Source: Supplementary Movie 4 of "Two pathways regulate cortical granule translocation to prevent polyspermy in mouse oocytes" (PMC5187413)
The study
The authors film live mouse oocytes going through meiotic maturation in culture, follow their cortical granules (vesicles whose contents are released at fertilization), and test how drugs, mutations and dominant-negative proteins affect where the granules are and how they move.

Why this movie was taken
It is the genetic test of the cytoplasmic actin network. The oocyte comes from an Fmn2-/- mouse, which lacks the actin nucleator Formin-2. The single grey channel is a fluorescent Rab27a fusion, used as a live label for cortical granules (GFP-Rab27a in the paper's comparable movies; the caption does not name the fluorophore). One oocyte, one panel. Confocal, shown as a maximum projection of typically three 0.65 µm sections. The printed clock is hh:mm, from -00:25 to 14:55, which over 185 frames is about 5 min per frame. Zero is probably nuclear envelope breakdown, but the caption does not say so. No scale bar; the paper assumes an oocyte diameter of 75 µm.

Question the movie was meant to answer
In an oocyte without Formin-2, how do the number and position of labelled granules in the cell centre and at the cortex change over time, if at all?

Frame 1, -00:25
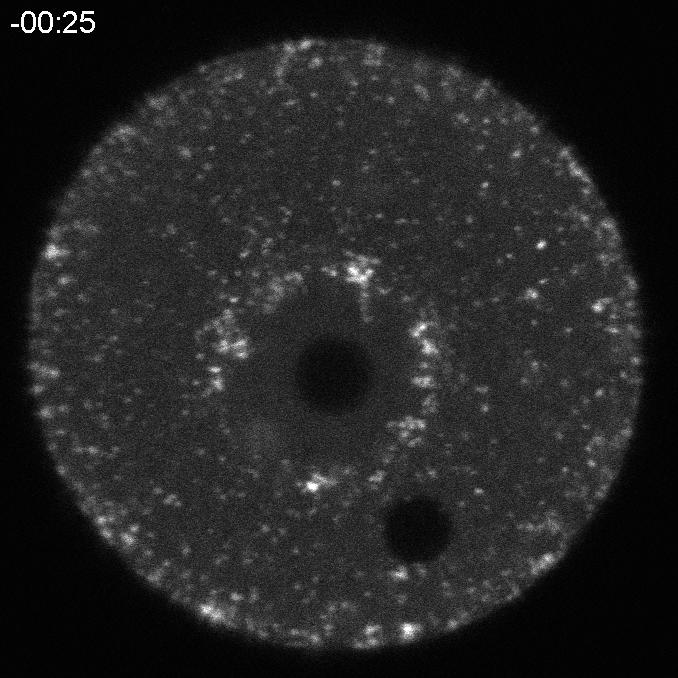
The mouse oocyte is storing cortical granules, secretory vesicles that fuse with the plasma membrane at fertilization and release enzymes such as ovastacin, which harden the zona pellucida against further sperm. In normal oocytes, Formin-2, together with Spire proteins, nucleates a cytoplasmic actin network along which myosin V motors carry vesicles outward. This oocyte lacks Formin-2, so the movie asks whether Rab27a-labelled granules can still leave the interior and build up at the cortex as meiosis proceeds.

The oocyte still appears to be in prophase arrest, with its germinal vesicle intact: a granule-free region about 25 µm across surrounds a dark sphere that is most likely the nucleolus. This fits a clock zero at nuclear envelope breakdown. A second dark sphere lies outside the nucleus and is probably a vacuole or lipid inclusion.

Rab27a marks three granule populations: bright clumps around the nucleus, single granules scattered through the cytoplasm, and a patchy layer beneath the plasma membrane. Some granules therefore occupy the cortex despite the mutation, perhaps having arrived during oocyte growth by a Formin-2-independent route. The perinuclear clumps could be granules stalled without actin tracks or newly made near the Golgi; one frame cannot separate these or show movement.

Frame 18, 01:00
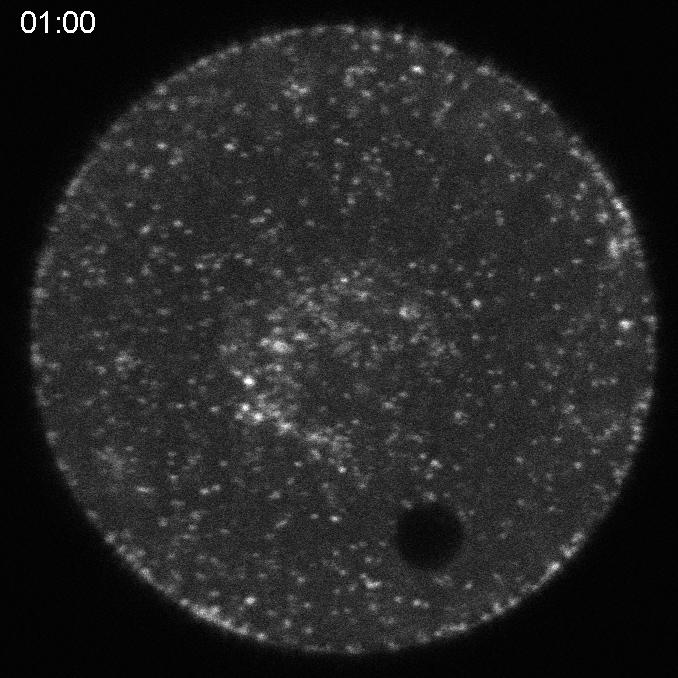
The oocyte has resumed meiosis: its nucleolus is intact at -00:05, a faint remnant at 00:00 and gone by 00:05, supporting time zero as nuclear envelope breakdown. The dark sphere outside the nucleus persists, so it is indeed a separate inclusion. CDK1 activation is known to dismantle the lamina and nucleolus at this stage.

Rab27a-labelled granules then close in on the former nucleus. Their clear zone shrinks from about 25 to 15 µm by 00:15, stays irregular until 00:45, and is largely invaded by 01:00, while the dense perinuclear clumps loosen into a lopsided central cloud. Loss of the nuclear barrier would let granules enter; new microtubules or collapsing perinuclear membranes may also draw them in, but neither is labelled.

So far the granules shift inward rather than outward. Distinct spots in the central region roughly double, from about 60 to 120, partly because clumps come apart, while the cortical band dims by about a third against the cytoplasm. The inclusion keeps its size, so a large focus shift is unlikely. At five-minute sampling, most individual paths cannot be followed.

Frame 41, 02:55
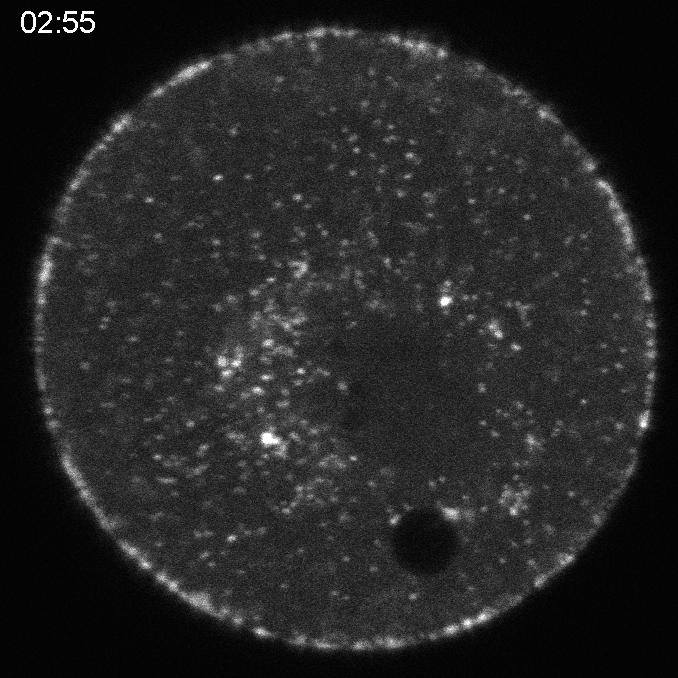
The oocyte is probably assembling its first meiotic spindle. From 01:20 granules leave part of the central cloud, and by 01:40 a lasting granule-free region about 15 µm across has opened, widening to about 20 µm by 02:35. Invasion of the former nucleus was therefore temporary. Microtubules packed between the chromosomes probably exclude vesicles, and small darker patches at one edge may be chromosomes, but neither is labelled.

Displaced Rab27a granules surround this region unevenly, with most still crowded on the side of the original cloud; some sit in brighter clumps.

Meanwhile the outer cytoplasm gradually loses scattered granules, and the cortical layer becomes brighter and more continuous. The inclusion keeps its size, arguing against a large focus shift. Some granules therefore probably reach the cortex without Formin-2, perhaps on other actin filaments or by riding with other vesicles; inward movement or fading of the label could also thin the cytoplasm. The centre, however, has clearly not emptied.

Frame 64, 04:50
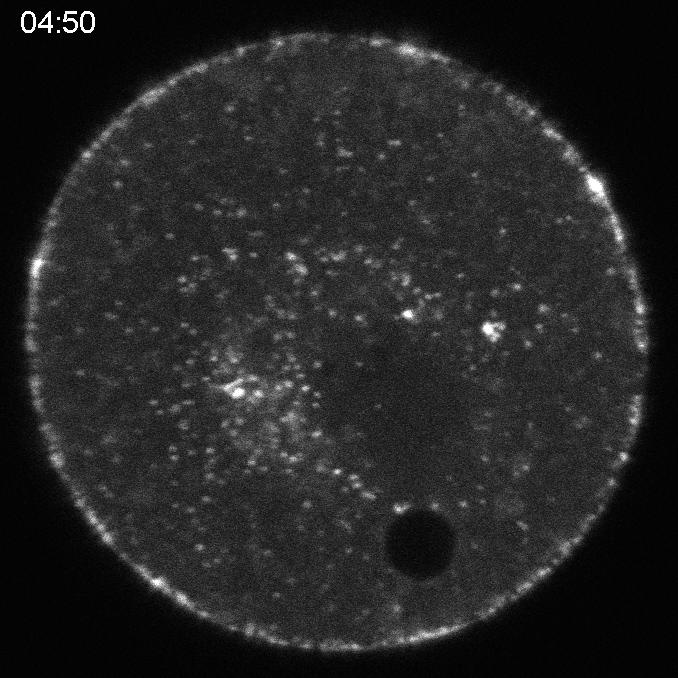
The oocyte appears to be holding a meiotic spindle about 10 µm from its centre, with no sign of movement toward the cortex. The granule-free region stays up to 20 µm wide and keeps its place beside the inclusion. The darker patches recur along its edge through 04:30 but remain off its middle, so if they are chromosomes, they do not yet form a clear metaphase plate. In this study's control oocyte the spindle region is already well off centre by 04:45, so the fixed position here begins to fit the known need for Formin-2 in migration, although timing varies between oocytes.

Rab27a granules still crowd one side of this region. Their clumps shift and change shape over tens of minutes, probably clustering and loosening, though passage through the thin optical section could also do this. Granules become sparser on the opposite side and in the outer cytoplasm, while the cortical layer remains nearly continuous and its brightness levels off after the earlier rise. Slow outward delivery could continue, but a matching cortical gain is not clear. The persistent central cloud fits inefficient clearance without Formin-2-built actin tracks.

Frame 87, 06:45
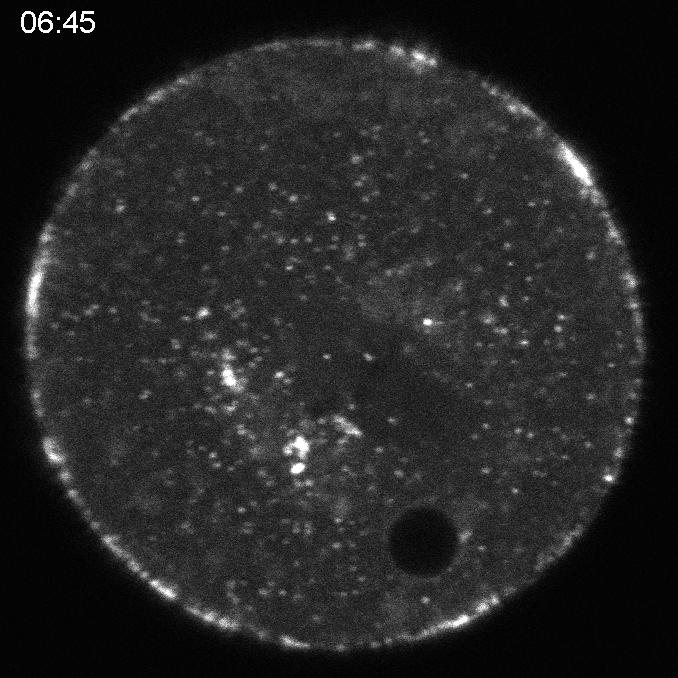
The oocyte is probably aligning its chromosomes while its central granules gather into clumps rather than clearing outward. Darker patches within the granule-free region line up by 06:20 into a bar about 8 µm long, which persists through 06:45 and would suit a metaphase plate seen edge-on, though chromosomes are unlabelled.

The Rab27a cloud beside it is still crowded with single granules at 05:45. By 06:05 it has narrowed to an arc of clumps along one flank, which persists at 06:45. Without Formin-2-dependent actin to keep vesicles moving apart, neighbours may tether or fuse, though these are unlabelled steps. Countable granules hardly change, at about 80-90 in the central region and 300 across the interior, so this is rearrangement more than loss.

The cortical layer grows patchier, with a few bright segments lengthening between dimmer stretches. Its average brightness stays level, which suggests clustering or local redistribution rather than net delivery.

The presumed spindle remains deep, though part of its clear zone is less sharply bounded by 06:45. The study's control oocyte has its spindle near the cortex by about 05:10, so absence of migration increasingly fits Formin-2 loss.

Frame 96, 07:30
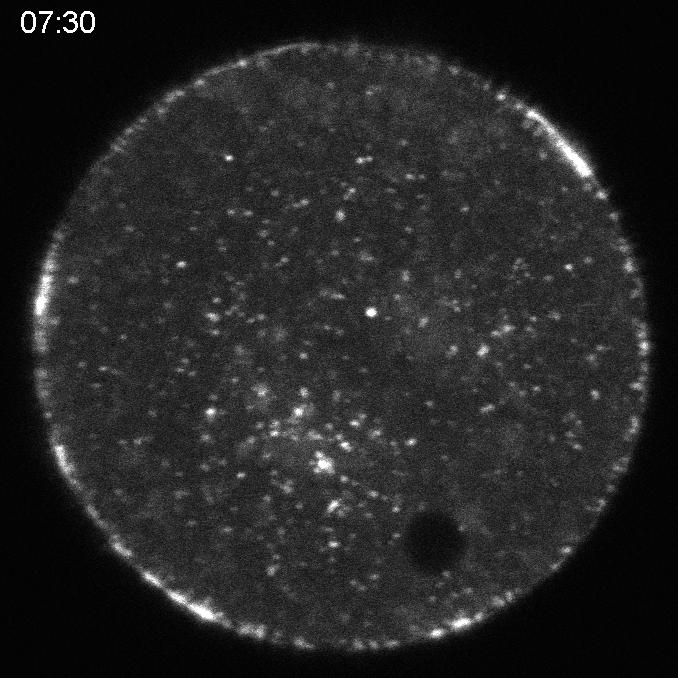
The oocyte's central granules are clustering reversibly, and the central store is not draining. The compact aggregates beside the presumed spindle loosen by 06:55, spread into a cloud of mostly single granules by 07:05, regroup into clumps by 07:15–07:25, and partly loosen again by 07:30. Weak tethering fits this better than permanent fusion, although granules passing through the thin section could mimic some of it.

A smaller Rab27a cluster also appears across the granule-free region until about 07:15, then thins. The darker patches between the two groups, seen again at 07:25, are elongated along the line that joins them. If they are an edge-on chromosome plate, the spindle axis runs across that line and the granules flank its equator rather than its poles, but no spindle marker confirms this. By 07:30 granules make the clear region hard to delimit; the inclusion's smaller profile suggests the section has shifted, so this need not mean spindle loss or movement.

The longest bright cortical segments persist, and one lengthens while a neighbour fades, suggesting local redistribution without clear net delivery.

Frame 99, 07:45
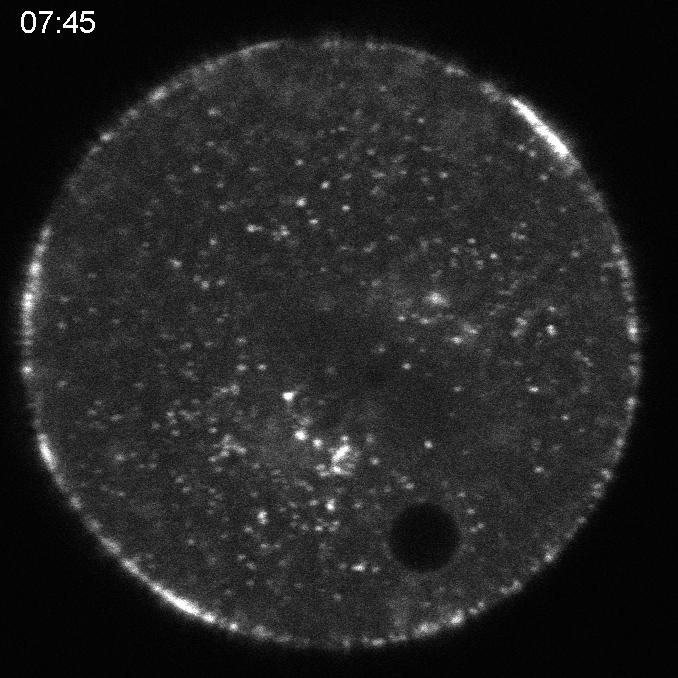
The oocyte still holds a probable spindle deep in its cytoplasm, now most likely at metaphase I, so the blurring at 07:30 was a change of section rather than spindle loss. The granule-poor region becomes distinct again by 07:40 as the inclusion regains its larger profile, and it has not approached the cortex.

Rab27a granules collect on two opposite sides, with a diffuse haze around each group about 21 µm from the other. At 07:40 a dark bar about 10 µm long runs between them, across the middle of the cleared region and at right angles to its long axis. This is what chromosomes lined up at the spindle equator would look like, so the hazes probably flank the equator and the poles lie at the two granule-free ends. Neither chromosomes nor microtubules are labelled, but the study's cytochalasin-treated oocyte shows the same arrangement.

The larger group is clumped at 07:35, mostly single granules at 07:40, and partly clumped at 07:45. Reversible association remains plausible, though the shifting section contributes. The main bright cortical segments persist without clear net gain, so the central store shows no sustained clearance.

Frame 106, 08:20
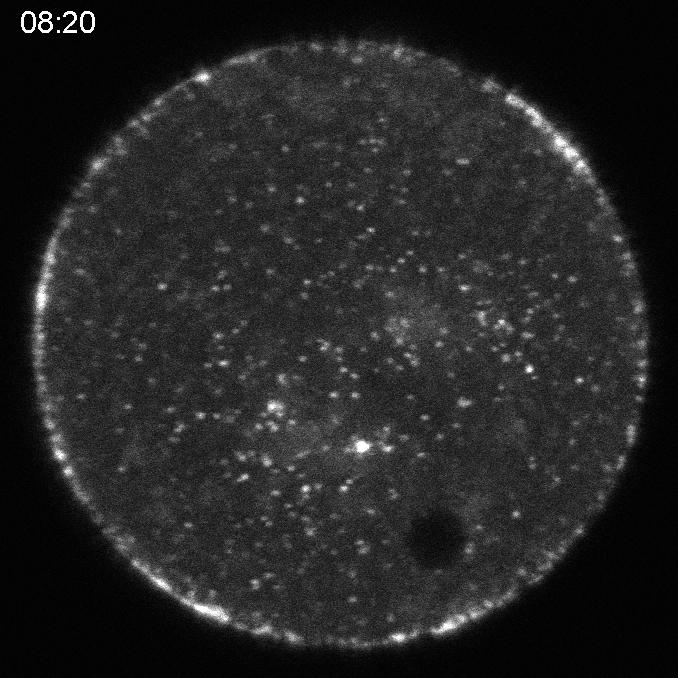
The oocyte keeps its meiotic apparatus deep in its cytoplasm, and two ill-defined Rab27a hazes persist on either side of it. They sit about 20 µm apart through 08:20, outlasting the clumps around them. A darker patch between them, visible at 07:50–07:55 and faintly until about 08:15, continues the chromosome-like bar and still favours hazes that flank the spindle equator rather than mark its poles. The haze could be Rab27a on small vesicles or other membranes crowded beside the spindle, but neither membranes nor microtubules are labelled.

Granules around both hazes again loosen: bright spots at 07:50–07:55 give way to mostly single granules by 08:05, then one bright aggregate stands beside the larger group at 08:15–08:20. Granules also appear between the hazes by 08:20, when the inclusion's smaller, blurred profile indicates another section shift, so this need not be invasion.

At the cortex, the longest bright segment becomes more beaded and a short neighbouring patch elsewhere evens out, suggesting local redistribution. Central granules remain plentiful, with no net outward clearance evident.

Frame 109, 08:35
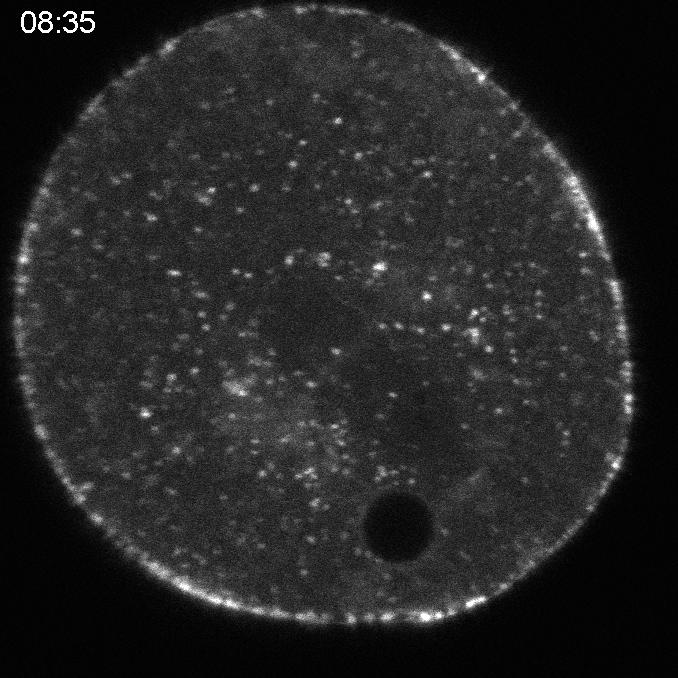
The oocyte has probably entered anaphase I. The chromosome-like bar seen between the hazes until about 08:15 is gone, and by 08:30 two darker lobes lie about 15 µm apart in an elongated granule-poor zone about 30 µm long. At 08:35 they are roughly 18–20 µm apart with a few granules between them, as if the spindle were elongating and separating chromosomes. The lobes line up along the zone's long axis, with a Rab27a haze on either side. The inclusion's larger profile shows that a section shift contributes to this clearer view.

The surface bulges only slightly at 08:30, then by 08:35 flattens on several sides, leaving a blunt corner, with no polar body or clear furrow. Actomyosin contraction triggered as CDK1 activity falls would fit this abrupt change just after the lobes part; a mechanical disturbance is possible, because the whole cell also shifts by about 3 µm.

Several granules briefly align in a row beside this zone, perhaps along a filament. One long-lived bright cortical segment fades by about half, so the contraction may be rearranging the cortical layer, without clear net exchange with the centre.

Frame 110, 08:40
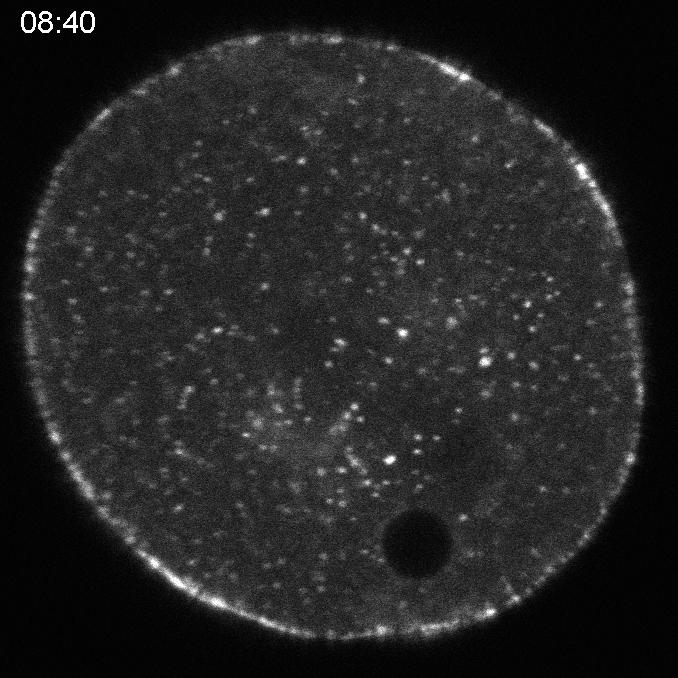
The oocyte remains deformed without a polar body or furrow, and its granule-poor zone is breaking up, as expected if anaphase is loosening the spindle midzone. Flattened stretches and the blunt corner persist at 08:40 while the whole cell shifts about 2 µm back toward its earlier place, so the contraction has not focused into a visible furrow; mechanical disturbance remains possible.

Rab27a granules now occupy much of the space between the two dark lobes, which have become fainter and seem to lie about 25 µm apart rather than 20. The inclusion keeps its size, so a large focus change is less likely, although the cell could have rolled. Spindle elongation would explain both changes, but the lobe edges are too vague to prove it.

The straight row of granules has dispersed, so that alignment was brief. Short rows beside the larger haze may be new alignments or moving granules. Central granules remain abundant. At the cortex, bright segments that had kept their places for hours are dimming or breaking up, while the average cortical brightness is not higher, so this looks like local rearrangement during contraction rather than outward delivery.

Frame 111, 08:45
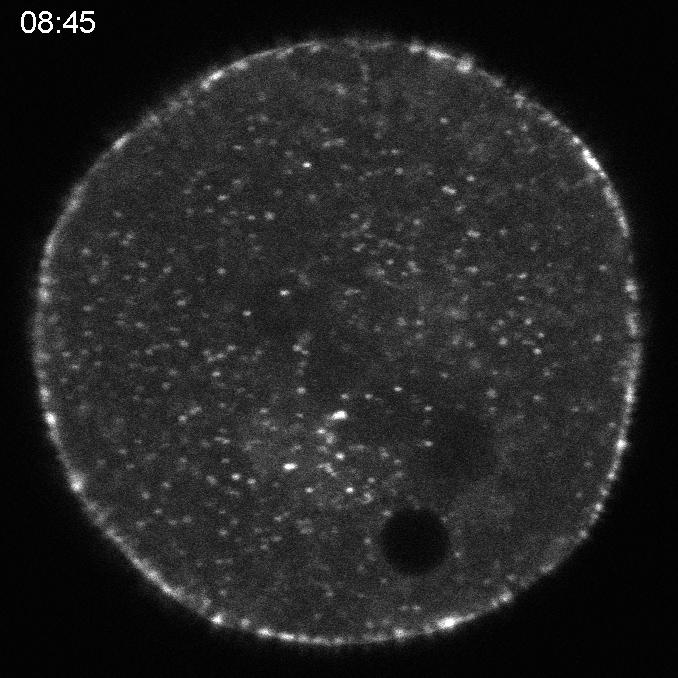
The oocyte's cortex is actively changing shape, which strengthens the case for contraction at anaphase over simple mechanical drift. One flank has moved inward by up to 3 µm and straightened, while the inclusion has barely moved. The contraction remains broad, with no furrow or polar body, and the straightened stretches lie roughly beyond the two ends of the lobe axis. Signals from separated chromosomes could bias the cortex this way, but that is a guess.

The two granule-poor lobes are clearer again, about 26 µm apart. The lobe near the inclusion now contains a compact body, darker than its surroundings and about 5 µm across, as a condensed chromosome set would be. Few granules lie between the lobes, so my 08:40 reading that this zone was breaking up was premature. The spacing has grown from about 15 µm at 08:30, which fits anaphase chromosome separation deep in the cell.

Rab27a granules stay plentiful around the larger haze, where two bright clumps stand out. A thin labelled strand reaches about 6 µm inward from the cortex, possibly a membrane fold or a granule row. No net outward delivery is evident.

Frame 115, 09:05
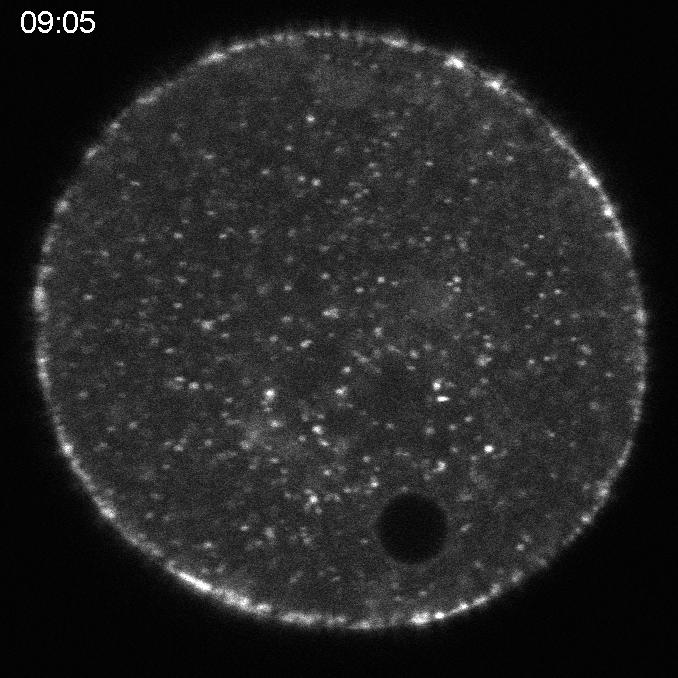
The oocyte relaxes its cortex without dividing. Its flattened flanks soften from 08:50 but are still not fully round at 09:05, and no furrow or polar body has formed. This fits a contraction that never focused into a cytokinetic ring. Fmn2-/- oocytes are known to fail polar body extrusion through a cytokinesis defect. Loss of Spire1 and Spire2, Formin-2's partners, leaves anaphase on time but the furrow unassembled, and a deep spindle was not the cause there (PMC3128265).

The chromosomes have probably already separated, so this would be telophase in an undivided cell. A compact dark body stays at one end of the former lobe axis until about 09:00, but its partner is lost from view. The granule-poor lobes become smaller and closer by 08:50–08:55, leaving mainly one vague clear zone about 12 µm wide by 09:05, perhaps as spindle microtubules disassemble, although rotation or a moved section could do this. The Rab27a hazes persist on either side.

Granules clump at 08:50–08:55, line the cleared zone in a curved row at 09:00, then scatter more evenly, supporting reversible association. One cortical segment near the larger haze brightens from 08:50, suggesting local accumulation or delivery, but many granules remain inside.

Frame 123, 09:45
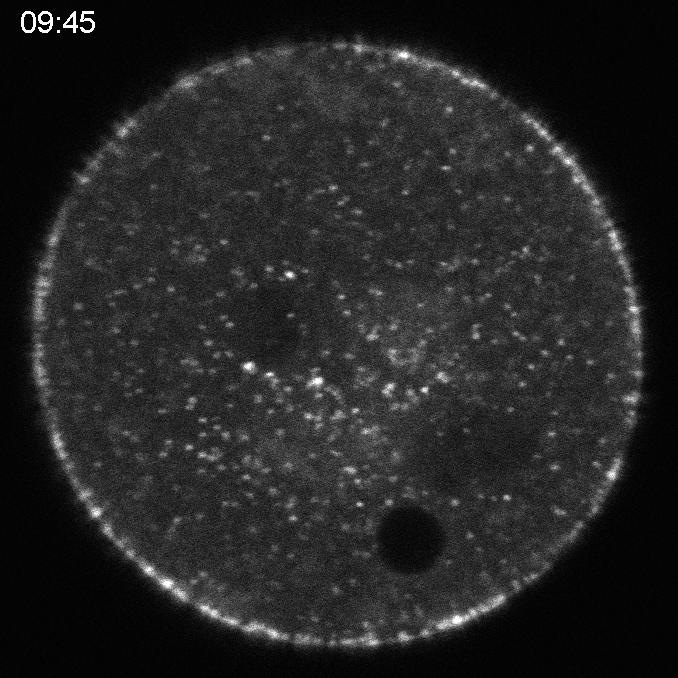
The oocyte is probably past anaphase and now carries two separated chromosome sets deep in one undivided cytoplasm. Two granule-poor areas, roughly 12 µm apart at 09:20 and still close at 09:30, lie about 28 µm apart by 09:35 and 26 µm apart at 09:45, when both are growing darker and clearer, as if microtubules were reassembling around each set. In oocytes depleted of Spire1 and Spire2, Formin-2's partners, two separate spindles form after telophase without cytokinesis (PMC3128265). The inclusion's profile changes only a little, so a large focus change is unlikely, though rotation could contribute. The cell has become round again by about 09:30, with no furrow or polar body.

Rab27a granules crowd the space between the lobes, as if entering a spindle midzone that has loosened, while the two hazes merge into this crowd. Bright clumps there at 09:40 partly loosen by 09:45, again arguing for weak association. The far outer cytoplasm looks sparser, so some granules may have moved inward. Meanwhile the longest bright cortical segment dims and evens out. Neither change suggests net outward clearance.

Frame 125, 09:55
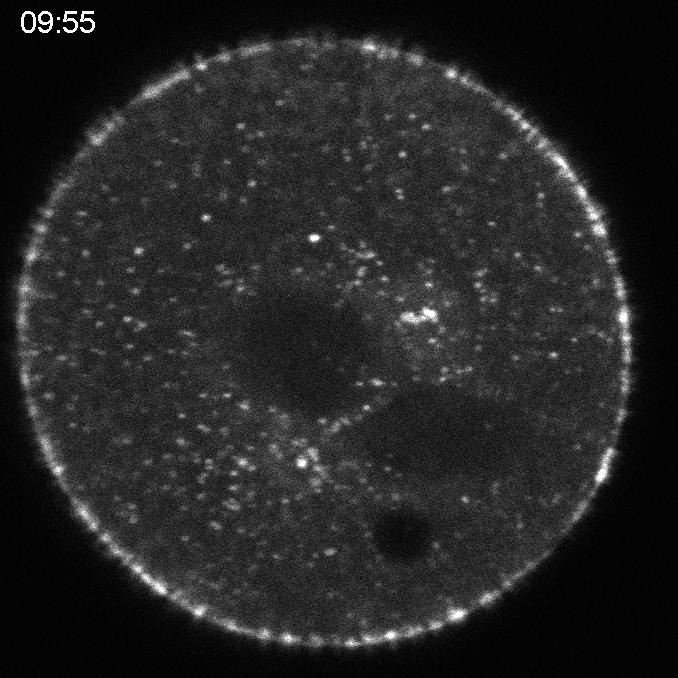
The oocyte is probably enlarging two microtubule-rich domains, perhaps a new spindle around each separated chromosome set, which squeeze Rab27a granules out from between them. By 09:50 the smaller granule-free lobe has widened to roughly 12–15 µm while the inclusion keeps its size, so this early growth is unlikely to be focus alone. By 09:55 both lobes are broad and sharply bounded, and their centres have drawn together from about 26 to 18 µm. The inclusion now looks smaller, so a section shift or tilt may contribute, but the approach was already under way at 09:50, when they were about 22 µm apart. The oocyte stays round, without a furrow.

The granules crowding the midzone at 09:45 are now reduced to a thin row across the lobe axis, with the rest gathered at the two flanking hazes, so that filling was temporary. One haze gains an elongated bright aggregate.

The cortical layer brightens by about 30% in these ten minutes, around most of the circumference, while the cytoplasm does not. This could be a burst of granule delivery, perhaps as contraction ends and the cortex is rebuilt, or the section crossing the cortex differently; granules inside hardly fall in number, so it is not clearance.

